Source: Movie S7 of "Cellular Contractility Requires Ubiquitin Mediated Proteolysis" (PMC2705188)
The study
The authors use time-lapse microscopy of cultured cells to study how cellular contractility is regulated, using drugs and mutant lines that affect microtubules, the RhoA pathway and protein degradation.

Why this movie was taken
It tests the proteasome inhibitor MG132 on NIH3T3 mouse fibroblasts treated with nocodazole, which depolymerizes microtubules and arrests cells in mitosis. Clip A: one cell stably expressing mCherry-α-tubulin; left panel bright field/phase (labelled BF), right panel α-tubulin fluorescence in grey. Nocodazole was added 4 h before the clip; MG132 was added at about its start (0 min), when the cell was already arrested. Clip B: a single transmitted-light panel of NIH3T3 cells kept 15 h in nocodazole plus MG132, then washed and replated in drug-free medium. Time is printed in minutes; the two clips are separate experiments, so the clock is not continuous across them (the last frame of clip B reads 724 min). Frame interval and scale are not given.

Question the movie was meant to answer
How do the shape and movements of an arrested cell behave over the hours after MG132 is added, and what do cells do after both drugs are removed?

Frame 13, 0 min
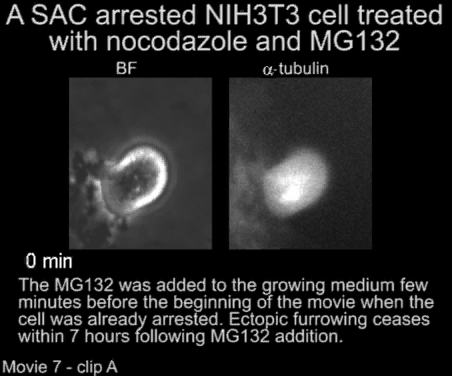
The system is a single NIH3T3 fibroblast held in mitosis, and the part under test is its contractile cortex, the actin and myosin II layer beneath the membrane. In a normal division, RhoA activates myosin evenly as the cell rounds up. After anaphase, the spindle confines RhoA activity to the equator, where it drives the cleavage furrow. Nocodazole removes the microtubules, so unattached kinetochores keep the spindle assembly checkpoint (SAC) on, APC/C cannot target cyclin B and securin for destruction, and Cdk1 stays active. Microtubule loss can also release the RhoA activator GEF-H1, as known from other work, which could make the cortex contract in the wrong places. MG132 blocks the proteasome itself, so the experiment asks whether this misplaced furrowing depends on continued protein degradation, including slow cyclin B leakage during arrest.

The cell is now rounded up and thick, with a bright phase rim, but it is oblong with flattened flanks rather than spherical, so cortical tension is probably uneven; one still frame cannot show active furrowing. mCherry-α-tubulin fills the cytoplasm without a bipolar spindle, as expected of depolymerized microtubules. Its one bright off-centre patch could be tubulin remaining near the centrosomes, or an aggregate. MG132 has had only minutes to act, so this is effectively the starting state.

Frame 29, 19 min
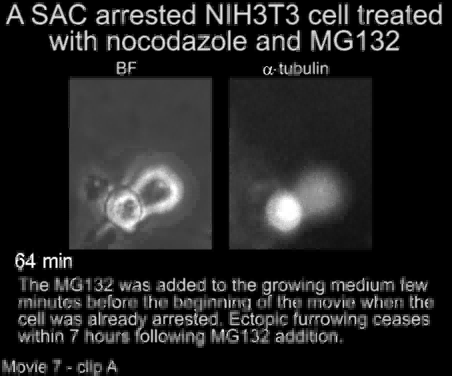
The arrested cell is furrowing without a spindle: over 64 min by the printed clock, its cortex cinches a waist that turns one oblong body into two lobes. The flattened flanks are indented by 16 min, the neck is narrow by 32 min, and by 48 min a sharp boundary separates the lobes, supporting the earlier guess of uneven tension. Probably RhoA-driven actomyosin, perhaps activated by GEF-H1 released from microtubules, contracts as a self-reinforcing band and squeezes cytoplasm to either side. Such an ectopic furrow need not mean mitotic exit, and the frames cannot show whether the lobes remain connected.

Tubulin stays diffuse or patchy, with no spindle or midzone bundle to position the furrow. It looks brighter in the compact lobe, but the other lobe has gone out of focus, so unequal partitioning is unproven. An hour of MG132 has therefore not stopped contraction; whatever proteasome block changes must act more slowly.

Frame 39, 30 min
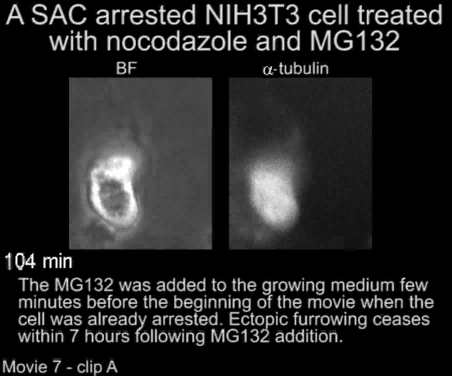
The ectopic furrow has let go: the arrested cell pulls its two lobes back into one body, so this constriction was reversible and not a completed division. The neck holds through 80 min on the printed clock, while the compact lobe seems to swell slightly as the other shrinks. By 96 min the separate lobes are gone, leaving an irregular mass with a pale, bleb-like bulge, and by 104 min the cell is oblong again with a shallow notch below one end.

The lobes were therefore probably still connected, settling the earlier doubt, although one lobe rolling over the other could contribute. Tubulin now fills a single mass more evenly, which fits shared cytoplasm and weakens the case for unequal partitioning. Without a spindle midzone to anchor RhoA signalling, contractility probably shifts around the cortex, and pressure differences drive cytoplasm back through the neck. The cortex is still remodelling vigorously, so MG132 has not yet quieted it.

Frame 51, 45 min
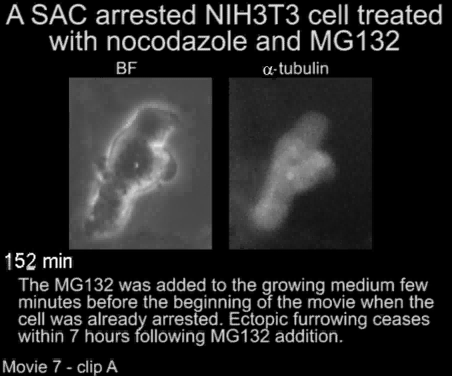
The arrested cell is now throwing its cytoplasm along its length and out through its flanks, so contractility is still strong but keeps changing place. In the first 16 min of this interval (104 to 120 min) the compact body roughly doubles in length, starting with a knob pushed out at one end. It then stays elongated while blebs crowd one flank, a waist forms near the opposite end by 136 min, and by 152 min the other flank bulges sideways beside a deep notch, capped by a clear bleb. Probably myosin squeezes one cortical region, and pressure pushes cytoplasm out wherever the cortex is weaker or has detached from the membrane.

Tubulin dims by about 40% per unit area as the cell lengthens, but its total signal over the cell hardly changes, so the body has become thinner and flatter rather than losing tubulin. That one continuous, evenly filled body stretches out, instead of two lobes, supports the view that the earlier lobes had rejoined. No microtubule array or nucleus is evident, so nothing here signals mitotic exit.

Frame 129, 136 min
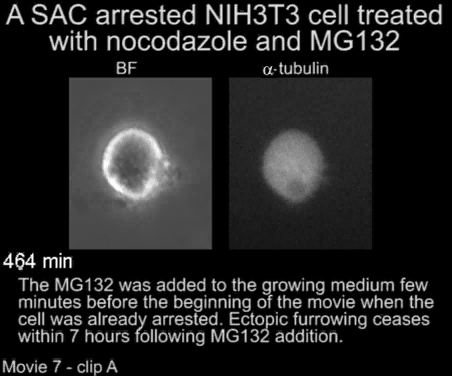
The arrested cell has now lost its ectopic furrow and rounded up, so cortical tension has probably become nearly uniform. Furrowing fades in two steps. Until about 256 min by the printed clock the cell still reshapes and blebs from place to place, pinching off a small knob at 240 min. From 272 min one neck stays put, dividing a large, tubulin-rich body from a smaller lobe for more than two hours. That lobe shrinks after about 340 min, is a tapered stub by 416 min and is gone by 464 min, probably drained back through an open neck. Only small blebs or fragments remain on one flank.

The block may let a protein build up that restrains contraction upstream of RhoA and is normally destroyed. Stabilized cyclin B is a weaker explanation: in companion movies of this study, a cell arrested with nondegradable cyclin B1 still furrows strongly once nocodazole removes its spindle, whereas a cell with disabled ubiquitination stays round in nocodazole. General toxicity is also possible, though the intact outline and retained tubulin argue against lysis. Tubulin stays diffuse, without a spindle; the small dim region beside the former neck could be a vacuole, an aggregate or chromosomes, so it does not establish mitotic exit.

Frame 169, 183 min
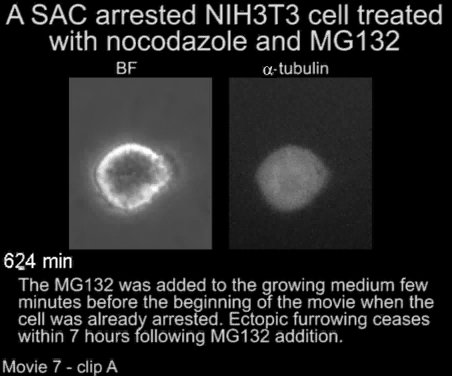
The arrested cell stays round and undivided for another 160 min by the printed clock, so the loss of ectopic furrowing is lasting rather than a pause between contractions. Its cortex still has one weak flank, which blebs repeatedly. The flank pushes out at 504 and 544 min, makes a clear, vesicle-like bleb at 576 min, has largely drawn it back by 584, and makes its largest one at 592 min, which is gone by 600. A smaller bleb appears on another side at 568 min. By 624 min the active flank is a blunt point.

Tubulin rises in the flank with each large bleb and falls again within 8 min, which suggests that cytoplasm enters and returns, so these were attached blebs rather than only loose fragments. In other cells, blebs retract when actin and myosin reassemble beneath the detached membrane. If that happened here, the cell is alive and MG132 has suppressed organized furrowing without abolishing contractility. Faster cycles could be missed between frames 8 min apart.

The cell does not respread, and tubulin forms no array, consistent with continued arrest. Its dimming, about 12% over the interval, could be bleaching. The dim region has faded, so its identity remains open.

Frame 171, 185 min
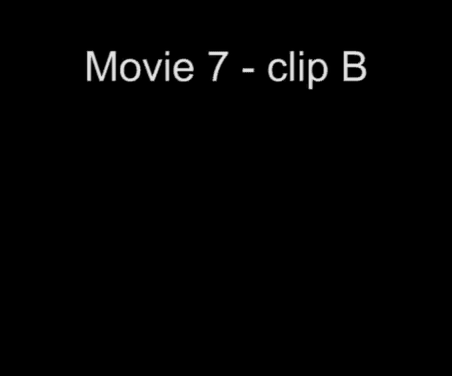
No cell is visible in this interval, because a title card separates the two experiments. The arrested cell of clip A was last seen at 624 min round, undivided and without a microtubule array, so its eventual fate is unknown.

Clip B asks whether the quiet state after prolonged proteasome block is reversible or simply poisoning, the alternative left open earlier. Its NIH3T3 cells spend 15 h in nocodazole plus MG132 before both drugs are washed out. If they are healthy, tubulin should repolymerize into spindles, kinetochores should attach and silence the SAC, and the recovered proteasome should degrade securin and cyclin B. Anaphase, a spindle-positioned furrow and respreading would then be expected. Blebbing into fragments or lasting rounding would instead point to toxicity. Because these are different cells, recovery would argue against general toxicity without proving that the clip A cell could have recovered.

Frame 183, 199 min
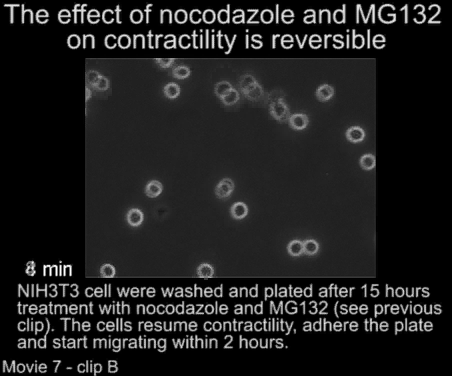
The washed cells begin clip B as a population of separate, nearly uniform spheres, with no spread edges or protrusions and no convincing furrow. This matches the quiet, rounded state that the clip A cell reached after hours of MG132. Roundness alone does not prove mitotic arrest, though, since any freshly replated fibroblast is round until its integrins engage the plate. The mostly smooth, bright rims show no widespread blebbing or fragmentation, so 15 h in both drugs has not caused obvious mass death, although viability is still unproven.

Several cells have doubled outlines, but the printed clock is doubled too, near 8 min. Blended frames of loosely attached, drifting cells could explain these, so the pairs cannot be read as divisions.

In other cells, microtubules regrow within minutes of nocodazole removal, and MG132 inhibition is reversible. Spindle assembly and cyclin B destruction may therefore be starting, but neither is visible here. The caption's claim of renewed contractility, adhesion and migration within 2 h remains to be seen.

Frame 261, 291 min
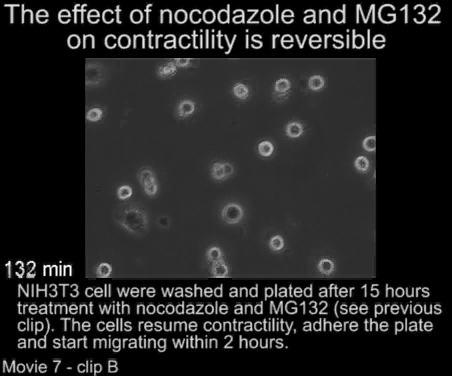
The washed cells are regaining contractility before adhesion, and at very different rates, so the quiet state is reversible in at least some of them. As early as 16 min by the printed clock, a rounded cell near the small dark spot bulges into a second lobe, and it keeps changing shape through 132 min. A central cell does the same, with a lobe at 48 and 68 min, a single oval at 112 min and another bulge at 132 min. Drifting largely stops after 28 min, as expected once integrins grip the plate. Only then does spreading follow: the cell beside the dark spot flattens by 48 min and has a broad, ragged edge by 112 to 132 min, when a neighbour also begins to widen.

Lobing probably reflects RhoA and myosin reactivation as the recovering proteasome removes whatever had restrained them, although blebbing alone could mean stress or early apoptosis. In a companion movie, untreated detached NIH3T3 cells flatten within about half an hour, while nocodazole-treated ones lobe without spreading. The lobing cells here resemble the latter, so their microtubules may not have fully recovered. Spreading argues against general toxicity.

Many cells remain smooth spheres, perhaps still arrested or slower to attach. No clear division or directed migration is visible yet, so the caption's two-hour migration claim is not supported here.

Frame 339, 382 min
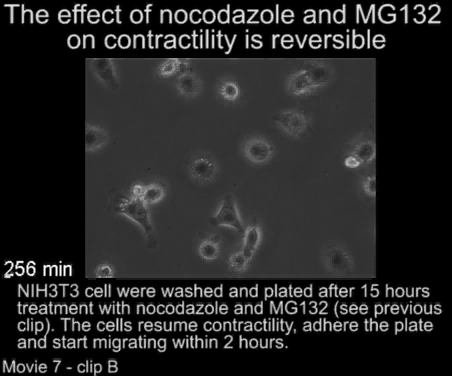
Most of the washed cells are now respreading and some are polarizing, so recovery is widespread but unsynchronized. The large neighbour that had begun to widen flattens by 172 min on the printed clock and forms a triangle by 236 min, its concave edges stretched between pointed corners. Contractility has probably shifted from a rounded cortex to stress fibres pulling on adhesions, and the elongation fits microtubule regrowth, though neither is labelled. A smooth sphere spreads only between 236 and 256 min, after the restless central cell has alternated between oval and round and begun to flatten. Many of the late spheres were therefore alive, which further weakens general toxicity.

Respreading suggests low Cdk1 activity, but no clear anaphase or cleavage is visible, so some cells may have left mitosis undivided. One cell shifts more than its own diameter toward the triangular cell while flattening, possibly early migration. A small granular cell beside the first spreader shrinks and may be dying.

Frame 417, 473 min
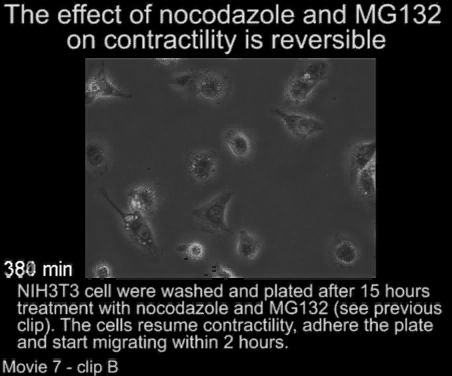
The recovering cells now show renewed contractility as repeated rounding and respreading, while others polarize like motile fibroblasts. The smooth sphere that had only just spread rounds up again by 268 min on the printed clock and is still round at 280. It partly flattens, is a teardrop by 340 min, rounds again at 364 min and has partly flattened by 380 min. Two others, one near the triangular cell and one at the edge of the field, also alternate. Reversal within about 24 min makes renewed mitosis unlikely; myosin tension probably periodically overcomes young adhesions, perhaps through uneven RhoA activity. The central cell that had lobed earlier, by contrast, now stays spread as a granular disc, so whole-cell contraction is a passing phase that each cell enters at its own time.

The first spreader draws its body into a spindle and extends a thin process beyond its former margin, a shape that usually requires microtubules. The triangular cell widens around a nucleus-like outline, supporting mitotic exit. A cell near the upper edge that had stayed rounded spreads between 316 and 340 min, so recovery remains unsynchronized. Several cells shift position, consistent with migration. No cleavage is clear, and one cell stays round.

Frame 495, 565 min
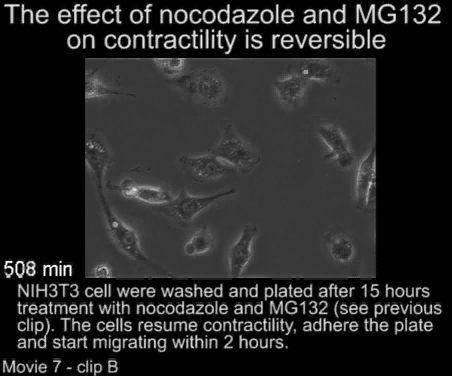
The recovering fibroblasts are breaking symmetry: contractility that rounded whole cells now probably acts mainly at rears and flanks, while actin-driven protrusion extends fronts. The disc-shaped cell near the triangular one elongates by 448 min on the printed clock, and the granular central disc does so by about 480 min. The triangular cell draws out into a long-tailed spindle. Such stable polarity usually depends on microtubules, so it fits regrowth after nocodazole.

Migration is now clear, since a spindle cell travels most of its own length away from a neighbouring pair near the upper edge. That pair slides out of overlap but stays in contact. In mid-field the opposite happens: the granular disc and the late-spreading cell, until now separate, touch at about 480 min and broaden their contact, so their junction is a meeting of two cells and not the remnant of a division.

Whole-cell contraction persists: the late-spreading cell narrows at 400 min, then stays spread, while a small cell beside the triangular one is a sphere at 400 min, elongated at 448, spherical at 464 and flatter, with a bleb, at 508. The first spreader's process reaches a neighbour. One edge cell remains round, so recovery is incomplete.

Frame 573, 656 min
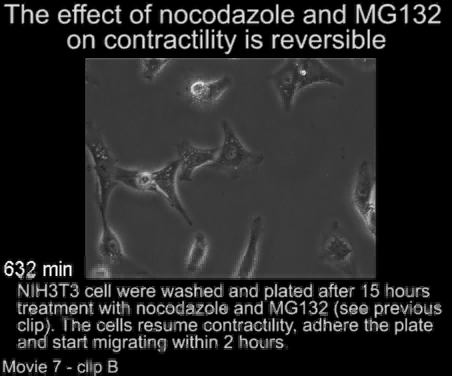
The recovering fibroblasts are now mostly motile, spread cells that crawl and tug on neighbours, while a few still contract as whole cells. The long-tailed spindle slides beneath its neighbour, swings round and has joined a branched cluster by 632 min on the printed clock, and the spindle cell that had been migrating reaches those at the field's edge by about 548 min. Probably front protrusion and rear contraction drive this, with new cell–cell adhesions resisting separation.

The central pair shows that pull: its contact stretches from a broad neck at 548 min to a thin strand at 560 to 580 min, then shortens until the cells lie close again. Because these two cells met only at about 480 min, the strand is probably a stretched adhesion rather than a cytoplasmic bridge left by division.

The small restless cell is a spindle at 548 min, a sphere at 612 and elongated again by 632, and a spread cell near the upper edge rounds abruptly at about 608 min. The latter could be contraction, mitotic entry or stress; no division is visible.

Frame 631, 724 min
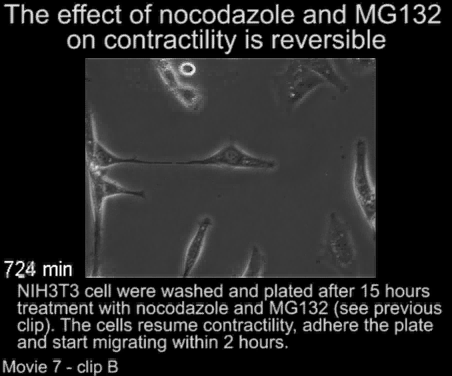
The recovered fibroblasts end the clip crawling and pulling hard on one another, so contractility now serves traction and migration. Between 632 and 676 min on the printed clock, the granular partner of the central pair is drawn into the edge cluster as a long process. By 696 min two processes reach the nucleated cell; one then recoils to a forked stub, and the other thins to a strand that looks nearly broken at 724 min. Probably myosin tension is overcoming the cell–cell adhesion.

Near the upper edge, the cell that had rounded abruptly is now a smooth, bright sphere that lifts away from the spread cell beside it and stays round to the end, nearly two hours in all. That is much longer than the brief contraction cycles of other cells, so lasting detachment or a mitotic block is possible, but it does not divide. The spread cell is triangular at 708 min but compact by 724, while a neighbour rounds and then lengthens, so whole-cell contraction persists.

The double block was therefore reversible in most cells. Removing both drugs together cannot isolate MG132's contribution, and no clear cleavage was seen.

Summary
An arrested NIH3T3 fibroblast shows that an actomyosin cortex can furrow without a spindle. In clip A (printed clock), the nocodazole-treated cell pinched into two lobes by 48–64 min, rejoined into one body by 96–104 min with little change in total tubulin signal, then elongated, blebbed and notched through 152 min. Tubulin stayed diffuse, with no midzone to position a furrow, so contraction probably wandered under misregulated RhoA. From 272 min a single neck stayed in place; its small lobe shrank to a stub by 416 min and was gone by 464 min. The cell then stayed round and undivided to 624 min, with repeated small blebs on one flank. Proteasome block probably lets an inhibitor of contraction acting upstream of RhoA persist; stabilized cyclin B alone is an unlikely explanation.

In clip B, different cells began as spheres after 15 h in both drugs. After washout, some lobed from about 16 min, before any spread. Some flattened by 48–132 min, most spread by about 256 min, and many were polarized and migrating by about 500 min. Several repeatedly rounded and respread, and neighbours pulled on one another until 724 min.

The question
The movie answers partly. After MG132 addition, the arrested cell kept furrowing and blebbing for hours, then settled into a lasting round shape. The 0 and 45 min label frames show the early shape and vigorous remodelling; the frames at printed 272–464 min show furrowing fade, and those to 624 min show it stay absent. After washout, most cells regained contractility, adhesion and motility, as the 199, 473 and 724 min label frames show. Reversibility is therefore clear, though obvious migration came later than the captioned two hours. One cell cannot prove that MG132 caused the quieting, and joint washout cannot separate the drugs. Companion movies help: a cell in nocodazole alone contracted for about seven hours after mitotic entry, a cell with disabled ubiquitination stayed round in nocodazole, and a cell with nondegradable cyclin B1 still contracted once nocodazole was added. In neddylation-defective cells, active RhoA restored contraction. Together they favour a degraded inhibitor upstream of RhoA, whose identity is unknown.

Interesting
1. Blebbing outlasted furrowing: one flank blebbed repeatedly in the otherwise round cell, with the largest bleb at 592 min gone by 600 min. Proteasome block may suppress organized furrowing more than local pressure-driven blebbing. Confidence is low to moderate, from one cell; image myosin, membrane and a RhoA reporter, then add blebbistatin.

2. Recovering cells repeatedly rounded and respread. The cell that stayed a smooth sphere until about 250 min rounded again by 268 and at 364 min, while the central cell that lobed early stayed spread by then. Contraction may be a passing phase that each cell enters on its own schedule. Untreated replated cells in a companion movie flattened within about half an hour and nocodazole-treated ones lobed, so slow microtubule recovery could contribute. I am confident of the shape changes but not the cause; test a RhoA biosensor with labelled tubulin and paxillin, with and without ROCK inhibition.

3. Spheres respread hours apart, with no clear cleavage seen, and the triangular cell showed one nucleus-like outline. Some cells may have left mitosis undivided and become tetraploid. Confidence is low, because chromosomes are unlabelled, divisions could be missed and initial mitotic state is unproven. Follow histone H2B and cyclin B reporters, then measure DNA content.

